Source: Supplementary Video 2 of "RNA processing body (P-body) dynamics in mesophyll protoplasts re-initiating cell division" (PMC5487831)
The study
The authors use fluorescent marker proteins to follow P-bodies, cytoplasmic RNA-protein granules involved in mRNA decapping, degradation and storage, in tobacco (Nicotiana tabacum) cells. They count them in cultured protoplasts and examine their movement in leaf cells.

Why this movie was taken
To view P-bodies and actin filaments together in living leaf epidermal cells. The cells were co-transfected with YFP-VCSc (P-body marker, C-terminal part of VARICOSE) and GFP-fABD2 (actin filament label). No inhibitor treatment is mentioned for this movie. Both labels appear in one greyscale confocal channel because GFP and YFP overlap, so they are told apart by shape: P-bodies are round white spheres, actin is fine filaments, networks and bundles. Single panel, 25 frames, 40x water-immersion objective. No clock is printed; a related still figure covers 2 min, but it is not certain that this movie has the same duration. A scale bar is drawn at lower right, its length not stated for the movie.

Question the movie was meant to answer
How are P-bodies positioned relative to actin filaments over time, and how, if at all, does each move?

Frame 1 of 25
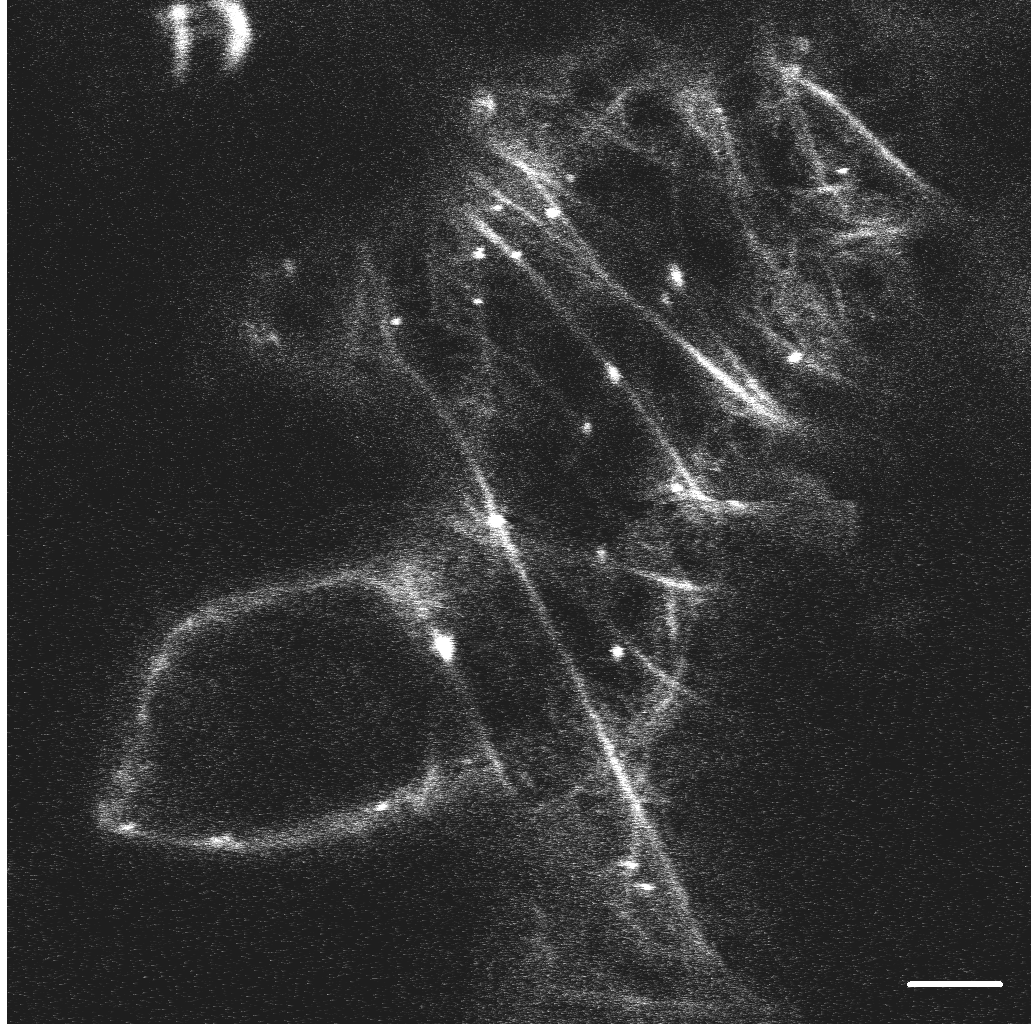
This leaf epidermal cell holds its cytoplasm as a thin layer between the wall and a large central vacuole, and actin bundles run through that layer as tracks. In plant cells generally, myosin XI motors walk along such bundles and drive cytoplasmic streaming. P-bodies share this cytoplasm. They are membraneless RNA-protein granules in which VARICOSE acts as a scaffold for the decapping enzymes, so YFP-VCSc marks where mRNAs can be decapped or stored. The movie asks whether each P-body rides the actin, stays anchored to it, or drifts free.

At the start the actin array is intact, with long bundles spanning the cell and a finer meshwork between them. Many P-bodies sit directly on filaments: one lies on the longest bundle and another partway along a parallel bundle, with more near bundle ends. Others, including a large one with a small neighbour in the upper part of the cell, have no obvious filament beneath them, though thin or out-of-focus actin could be missed. At lower left, the label follows a rim of cytoplasm around a dark interior, probably vacuole, and bright spots there are likely P-bodies, although the shared channel cannot exclude dense actin. Contact in one frame does not show attachment, and motion cannot yet be judged.

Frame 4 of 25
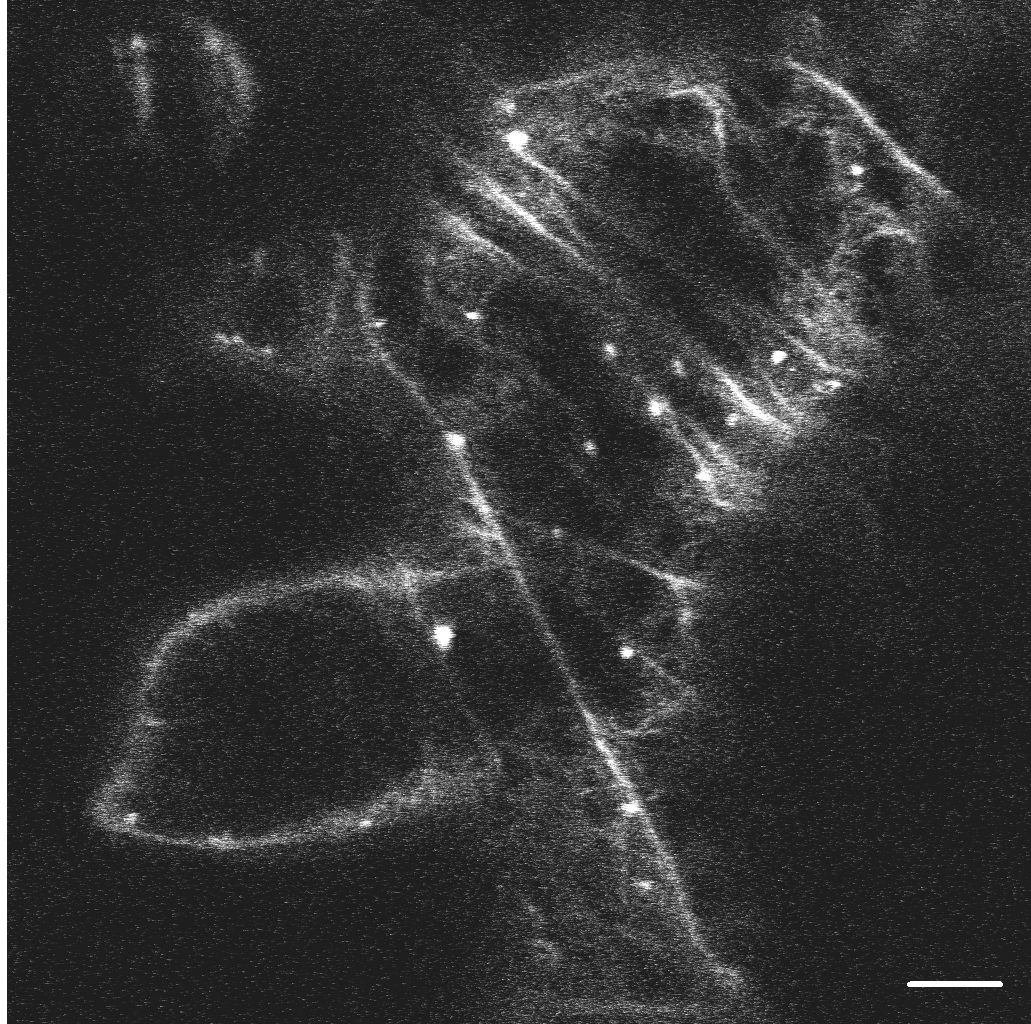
P-bodies in this cell are not all moving alike, which argues against bulk drift of the cytoplasm. The P-body on the longest bundle travels along it in successive frames toward its upper end, and a smaller one near the lower end moves in the same general direction to reach that bundle, while its close neighbour barely moves. Such directed travel along actin fits transport by myosin XI, directly or in a stream that myosin drives; the movie cannot separate these. On the parallel bundle, a P-body holds nearly still for three frames and then probably shifts the opposite way, although a second spot nearby makes its identity uncertain. The large P-body with a small neighbour leaves its place by frame 3, and neither can be traced; another large one appears beside the upper ends of the parallel bundles at frame 2 and stays. The large P-body beside the vacuole-like interior stays almost in place.

The actin array is also changing: both parallel bundles lose their bright middles by frame 4, while a curved bundle becomes clearer near the upper edge. Filaments may be unbundling and regrouping, or shifting out of the focal plane.

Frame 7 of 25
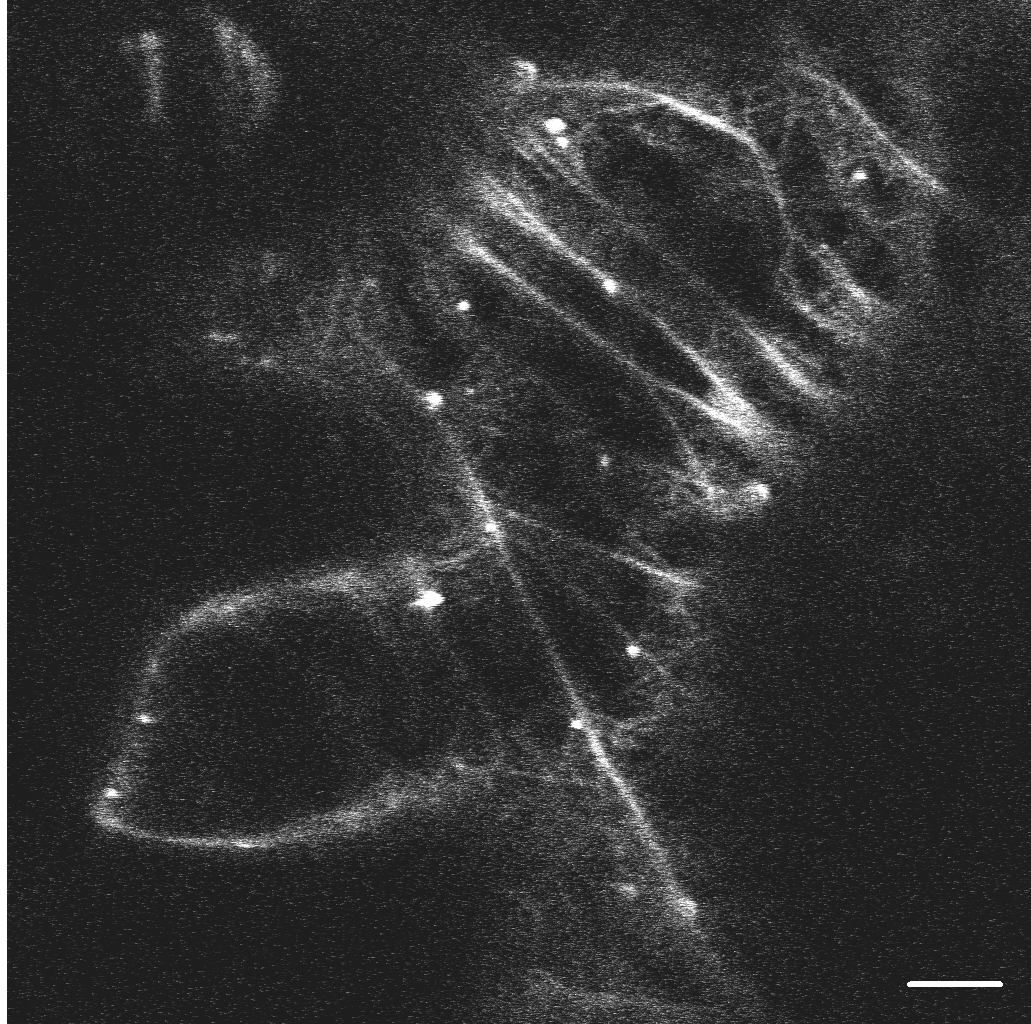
P-bodies in this cell switch between travelling and pausing, even on the same actin track. On the longest bundle, the upper P-body continues upward but slows, as the bundle ahead of it fades. A lower one hardly moves through frame 6, and a spot farther up at frame 7 is probably the same granule after a quick run. A small P-body follows a thin side filament to its junction with this bundle and slows there, suggesting that branches can feed P-bodies onto main tracks. Intermittent myosin engagement or local streaming could explain these changes; granules with no clear actin beneath them only creep.

The parallel bundles recover in turn: the upper one has a continuous middle again at frame 5, whereas the lower one is still broken then and becomes continuous only by frames 6 to 7. Their fading at frame 4 was therefore temporary and not lasting disassembly. They now converge at one end, and the curved bundle has strengthened, consistent with filaments regrouping, though focus may contribute. A P-body appears on one restored bundle at frame 7, its origin untraced.

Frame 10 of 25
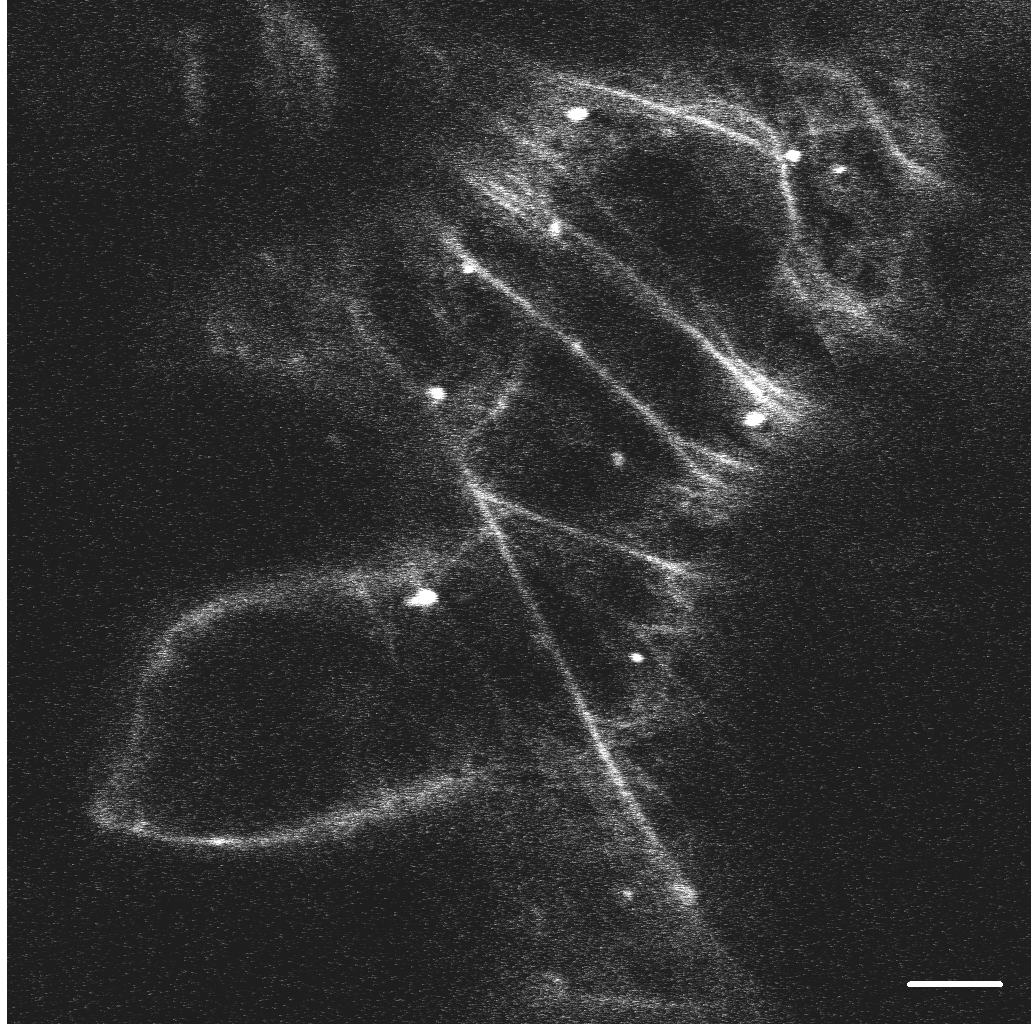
Actin bundles carry P-bodies in bursts here, and two of the runs end where bundles meet or bend. The P-body on the restored upper parallel bundle most likely covers about two-fifths of its length in one frame, reaches the convergence with its neighbour, then slows almost to a stop. A bright P-body appears on the curved bundle at frame 8, probably from its far end, runs to a sharp bend by frame 9 and stays there. At such sites myosin may run out of track, or streaming may stall. A small P-body on the lower parallel bundle moves the same way as the one on the upper bundle, while two on the longest bundle move up slowly; at frame 10 the lower of these probably persists as a dim spot farther up, and the other is indistinct. The large one beside the vacuole-like interior stays put.

The tracks are being rearranged too: by frame 10 the parallel bundles no longer converge, and the lower one aligns with a former side branch, leaving the arrested P-body beside the upper bundle's end. Below the near end of the curved bundle, a large P-body loses its small companion by frame 9; the companion may have moved off, so fusion cannot be claimed.

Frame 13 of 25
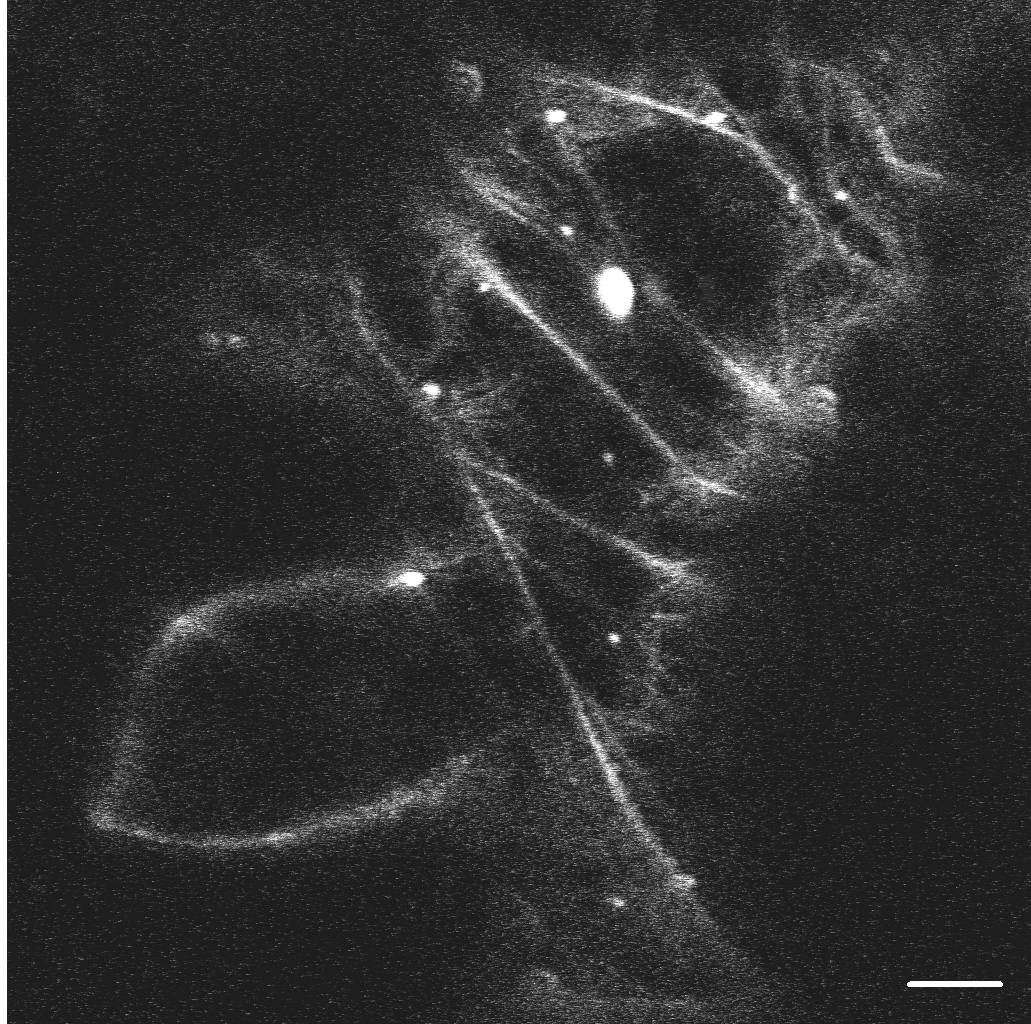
Large-scale streaming is now visible alongside P-body transport. A saturated body, roughly three times as wide as a P-body, enters at the ends of the parallel bundles by frame 12 and lies well down the upper bundle's path a frame later. Its identity is unproven, but similar oversized bodies also move in leaf cells carrying only YFP-VCSc, in the paper's companion movie, so a marker-rich body is more likely than anything actin-labelled; a plastid is not excluded. The bundle's middle fades as it arrives, perhaps displaced or out of focus.

The bend in the curved bundle was only a pause, not an endpoint: a P-body there most likely runs on beyond it by frame 11, then slows beside another at frame 12, and neither is clear there at frame 13. Meanwhile the bundle straightens into a smoother arc. The P-body on the lower parallel bundle probably makes a quick run to that bundle's end by frame 11, while another waits at its upper end.

The P-body at the old convergence lingers to frame 12, then is lost. The large one beside the vacuole-like interior creeps onto the actin-lined rim, so slow P-bodies can also contact actin.

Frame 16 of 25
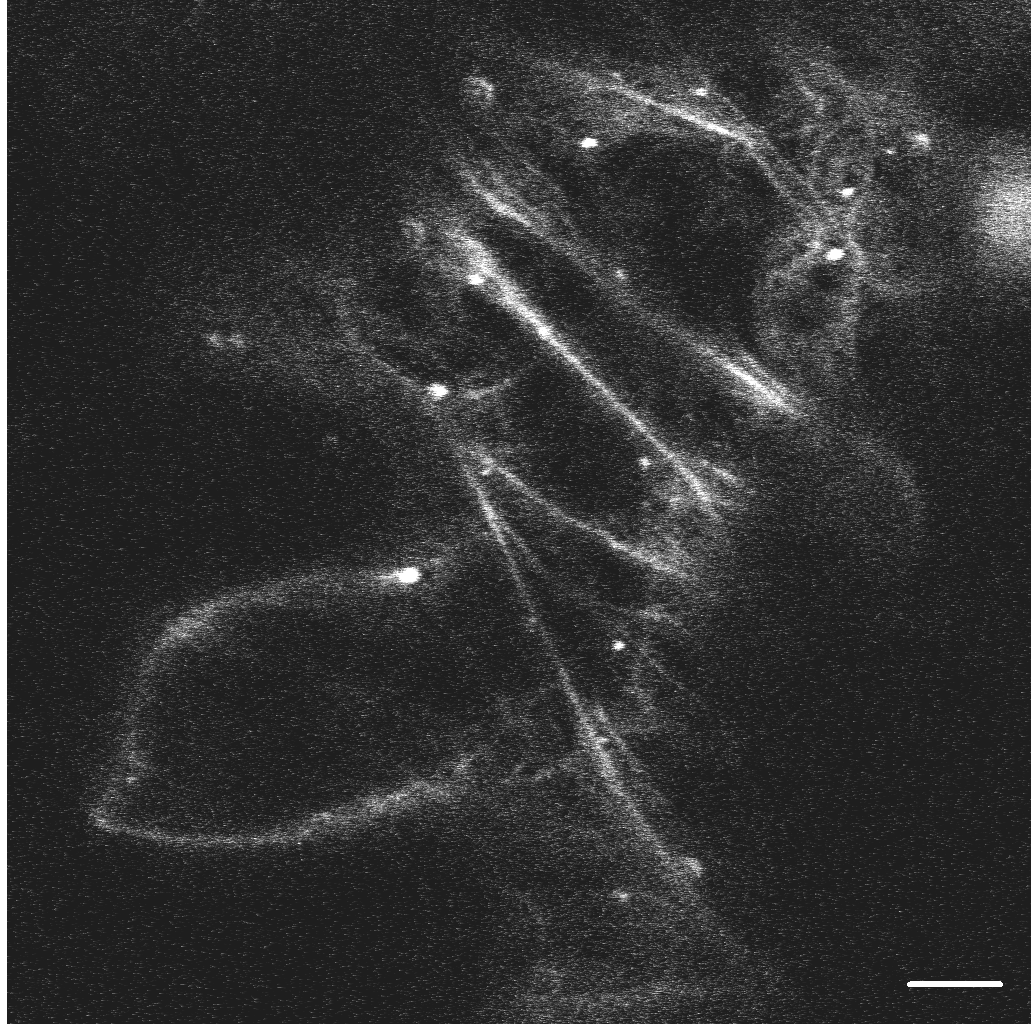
Streaming carries cargo of very different sizes the same way along the parallel bundles. The oversized body follows the upper bundle to its far end by frame 14, then moves beyond it, distorted and less sharp, at frame 15, leaving only a faint halo at frame 16. The blurred body at the cell margin in frame 16 is a different one, because its glow is already rising there while the first is still in view. A small P-body trails along the upper path, and the one that had waited at the upper end of the lower bundle now moves down it. Both advance most by frame 14, then slow, as expected if the passing flow eased or myosin-driven pulling became intermittent. The upper bundle's middle is faintly continuous again by frame 16, while the lower bundle keeps brightening, as if gathering filaments.

On the curved bundle, a P-body runs to the end, where the bundle splays into a meshwork, then halts by frame 15. A smaller one was already there at frame 14; one elongated spot remains at frame 15, but a faint second spot beside it at frame 16 suggests overlap more than merging. The neighbour in the meshwork and the granule on the vacuole-like rim barely move, so fast transport remains local.

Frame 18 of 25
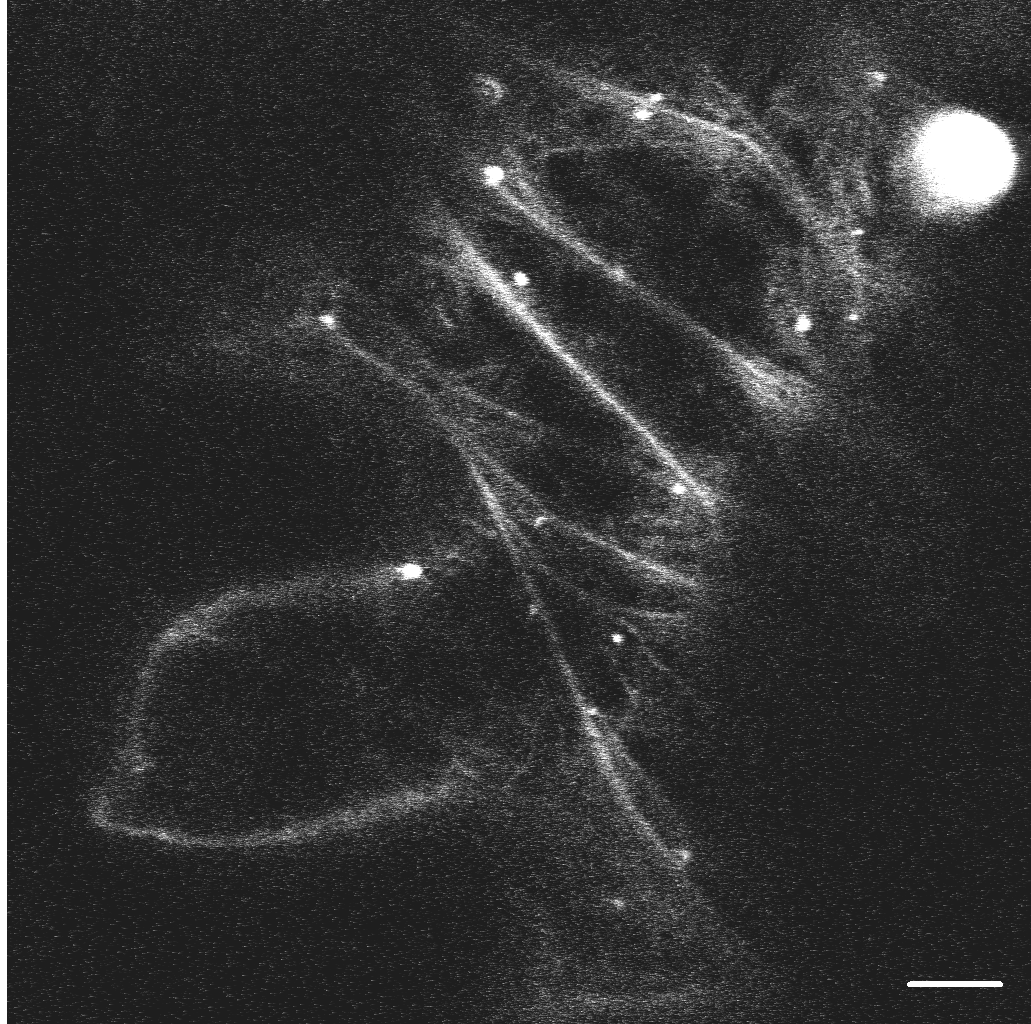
P-bodies in this cell can pass from rest to transport, so a granule's stillness does not mean it is permanently anchored. A P-body at the top of the longest bundle holds its place through frame 17. By frame 18 it is gone, and one lies at the far end of an actin branch that has become clear, most likely the same granule after a rapid run. The P-body with no obvious actin near the curved bundle creeps, then speeds up and reaches that bundle, consistent with capture by a track or by flow alongside it.

Where the curved bundle splays, two P-bodies are clearly separate at frame 17, and the larger moves off, slowly and then faster, around the meshwork. A P-body runs down the lower parallel bundle by frame 17, but cannot be followed reliably afterwards, and the small one on the upper bundle no longer moves.

The second oversized body comes in from the margin, sharpens and then slows. It is about twice as wide as the first, so it is not that body returning. Meanwhile, the P-body on the vacuole-like rim hardly moves, so mobilisation remains local.

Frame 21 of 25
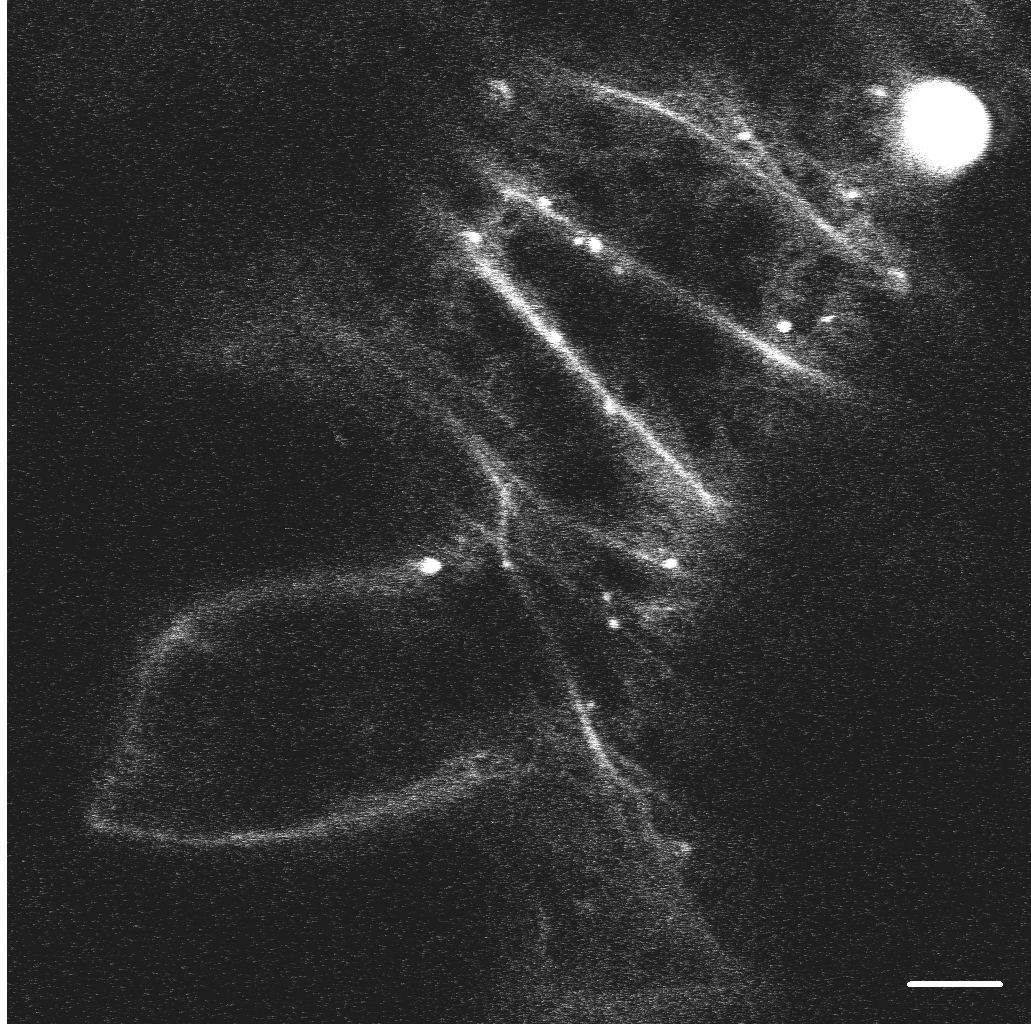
P-bodies on one track can travel the same way at different speeds, so uniform flow along the bundle cannot explain their movement alone. Two that start side by side on the curved bundle separate: the larger leads and, if the spot at the bundle's far end in frame 21 is the same granule, accelerates, while the smaller lags. Different motor engagement or distance from the track could cause this. On the upper parallel bundle, a P-body runs by frame 19, then nearly stops just short of a small spot that stays fixed there. Two more appear behind it by frame 21, suggesting a local obstacle or weakly driven stretch. The P-body on the faint branch runs farther out, then is lost.

Actin is also remodelling. The curved bundle straightens and the upper bundle's splayed end tightens, consistent with bundling. The longest bundle develops a sharp kink, probably from lateral pulling or zippering with neighbours. The P-body on the vacuole-like rim creeps toward it, still far slower than the runners.

